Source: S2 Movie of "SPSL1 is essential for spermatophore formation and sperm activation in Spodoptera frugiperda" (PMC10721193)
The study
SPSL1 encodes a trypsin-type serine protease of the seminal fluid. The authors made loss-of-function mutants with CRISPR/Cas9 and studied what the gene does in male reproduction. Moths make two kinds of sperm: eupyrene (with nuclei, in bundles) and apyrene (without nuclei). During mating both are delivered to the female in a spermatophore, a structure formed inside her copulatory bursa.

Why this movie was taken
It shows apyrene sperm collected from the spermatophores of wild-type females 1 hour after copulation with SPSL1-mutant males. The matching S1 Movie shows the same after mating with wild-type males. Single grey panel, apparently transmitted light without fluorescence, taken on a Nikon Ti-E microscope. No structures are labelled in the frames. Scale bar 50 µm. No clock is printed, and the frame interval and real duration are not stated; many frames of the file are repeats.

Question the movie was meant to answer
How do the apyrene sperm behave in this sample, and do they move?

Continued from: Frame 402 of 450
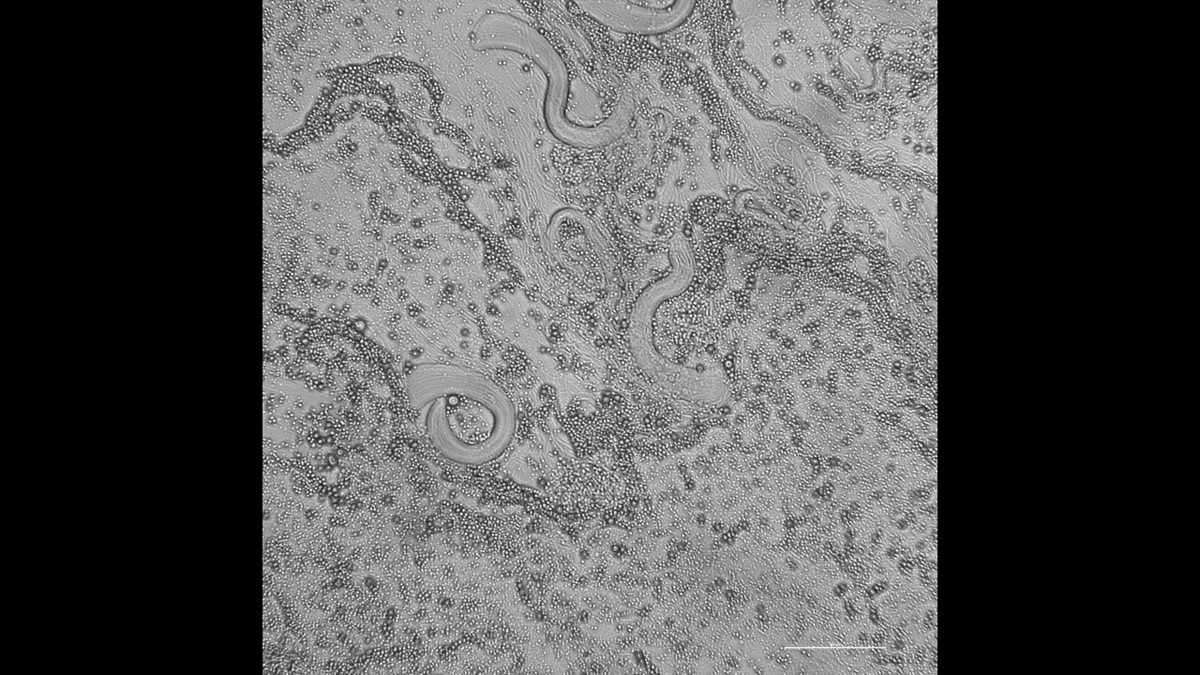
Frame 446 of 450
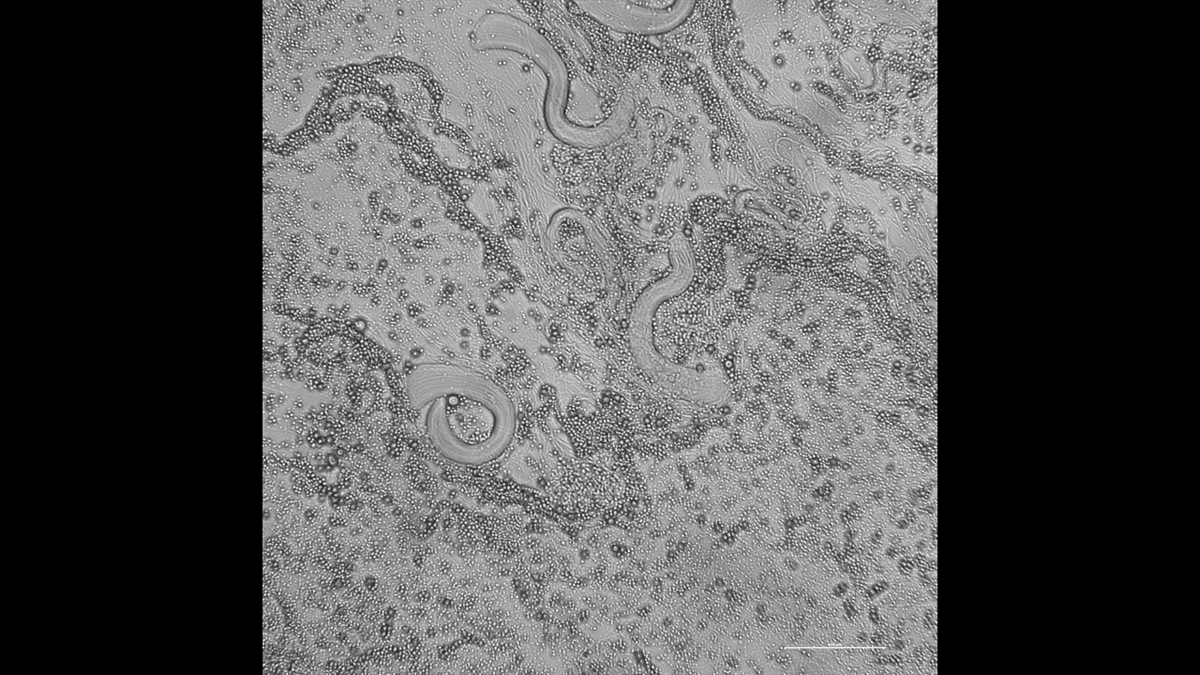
The apyrene sperm stay quiescent to the end of the movie: the exposed filaments beside the eupyrene bundles keep the curves they had, and the bundles, including the one closed into a ring, remain compact. The loose seminal granules outside that ring are still carried past it in the original direction by about 3 µm, with no filament bending among them.

For the question asked, the movie shows filaments, probably apyrene sperm, that were delivered to the female but do not visibly swim an hour after mating. Loss of SPSL1 therefore did not block their transfer in this mating. A fault in the protease step that normally switches on motility is a reasonable guess from the silkmoth, where a trypsin-like seminal protease does this, but stillness alone does not show which step failed. The wild-type movie must exclude handling damage, and rescue by added protease would separate unactivated sperm from dead ones.

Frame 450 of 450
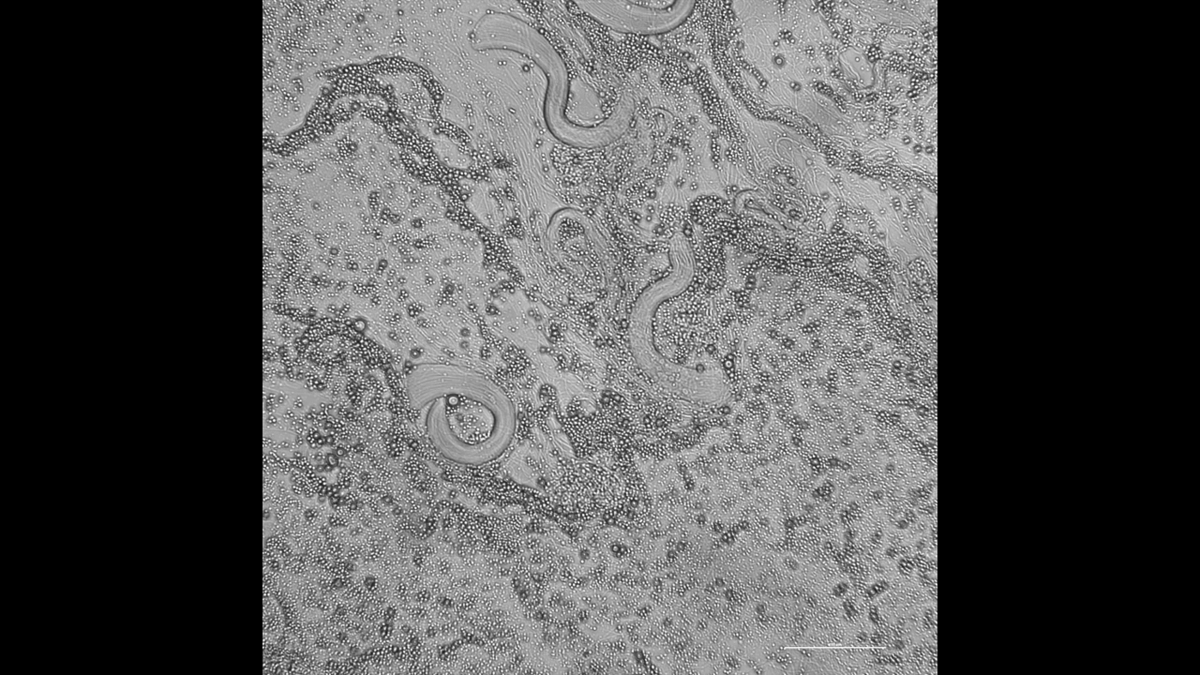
The apyrene sperm do not visibly move in these last few frames: the exposed filaments beside the eupyrene bundles keep their curves, the ring-shaped bundle stays closed, and the loose granules outside it shift by less than a micrometre. The interval is too short to add much, since it holds little more than one change of image and even a beating sperm might change little.

The whole movie therefore supports a limited answer: filaments that are probably apyrene sperm reached the spermatophore, but none seen here swims, and the only sustained motion is a slow current carrying loose granules. The matching wild-type movie differs: its fluid drifts too, but fine filaments there change shape or position between successive images and the granules jostle more, so sperm collected in the same study can move. That supports a motility defect in the mutant's ejaculate. Whether the missing step is protease activation depends on the mutant-delivered sperm proving alive and able to respond to protease.

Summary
In moths, apyrene sperm typically enter the spermatophore with still-bundled eupyrene sperm and seminal secretion. In the silkmoth, a trypsin-like seminal protease then starts apyrene swimming and also dissociates eupyrene bundles (PMC10926456); swimming is thought to help by stirring. This ejaculate, from an SPSL1-mutant male, was sampled one hour after mating. With no clock or frame interval, times can only be frame numbers, and the 450 frames hold only about 156 distinct images. At frame 1, hair-like filaments, probably apyrene sperm, lie in loose tracts between broad striated bands, probably eupyrene bundles, among abundant granules. Up to frame 450 the exposed filaments keep their curves, apart from a slight sway near one bundle's free tip, and the bundles, including the ring-shaped one, neither unwind nor visibly release sperm. Loose granules are not still: from start to end they stream slowly in constant directions, mainly past the outside of the ring, by about 3–5 µm per 45 frames in the fastest lanes. Strands, bundles and the granules inside the ring stay put. This smooth flow is probably a passive current through the preparation. The ejaculate was therefore delivered but shows no sperm-driven mixing; failed activation is a reasonable inference, not something seen.

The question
The probable apyrene sperm lie still: no exposed filament visibly beats, travels or sweeps granules aside. Frames 1, 139, 270, 356 and 450 show this best, in the granule-poor lanes beside the eupyrene bundles. The granule current confirms that real time passed and that fluid is mobile around them. The wild-type movie also drifts, but its fine filaments change shape or position between successive images and its granules jostle about twice as much, so wild-type sperm from the same study move. The movie thus answers the question for this field: no visible swimming after mating with the mutant. Brief or weak beating between images, or under granules, remains possible, and one field per genotype with unknown timing limits the comparison. It cannot show why the sperm are still: missing activation, death, adhesion to the glass or locally viscous secretion would look alike.

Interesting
1. The eupyrene bundles remain compact throughout. Curved bundles also remain in the wild-type movie, but they look looser, with separate threads at their ends. The mutant's bundles may lack apyrene stirring, or SPSL1 may digest the material holding them together, as loss of the protease Ser1 leaves silkmoth bundles undissociated (PMC8867212). In the related Spodoptera litura about 82% of bundles have dissociated by 30 minutes (PMC10926456). I am confident they are intact, and moderately confident that they are tighter than in the wild type. Bundle counts over time in both matings, and trypsin added to isolated mutant bundles, would test this.

2. Loose granules flow past granules that do not move. The secretion is therefore not gelled throughout; the held granules are probably stuck, packed or sheltered by bundles. A constant direction and pace favour a passive current over sperm, and the wild-type sample drifts too. My confidence is moderate. Tracer beads in sealed, timed wild-type and mutant samples would separate current, viscosity and sperm-driven mixing.

3. The filaments lie separately yet roughly parallel, in tracts. If they are apyrene sperm, they may have left their bundles without swimming apart, so dispersal and motility would be separate steps. Drag during spreading could also align them. My confidence is moderate to low. Nuclear and tubulin staining in intact spermatophores would test identity and arrangement.

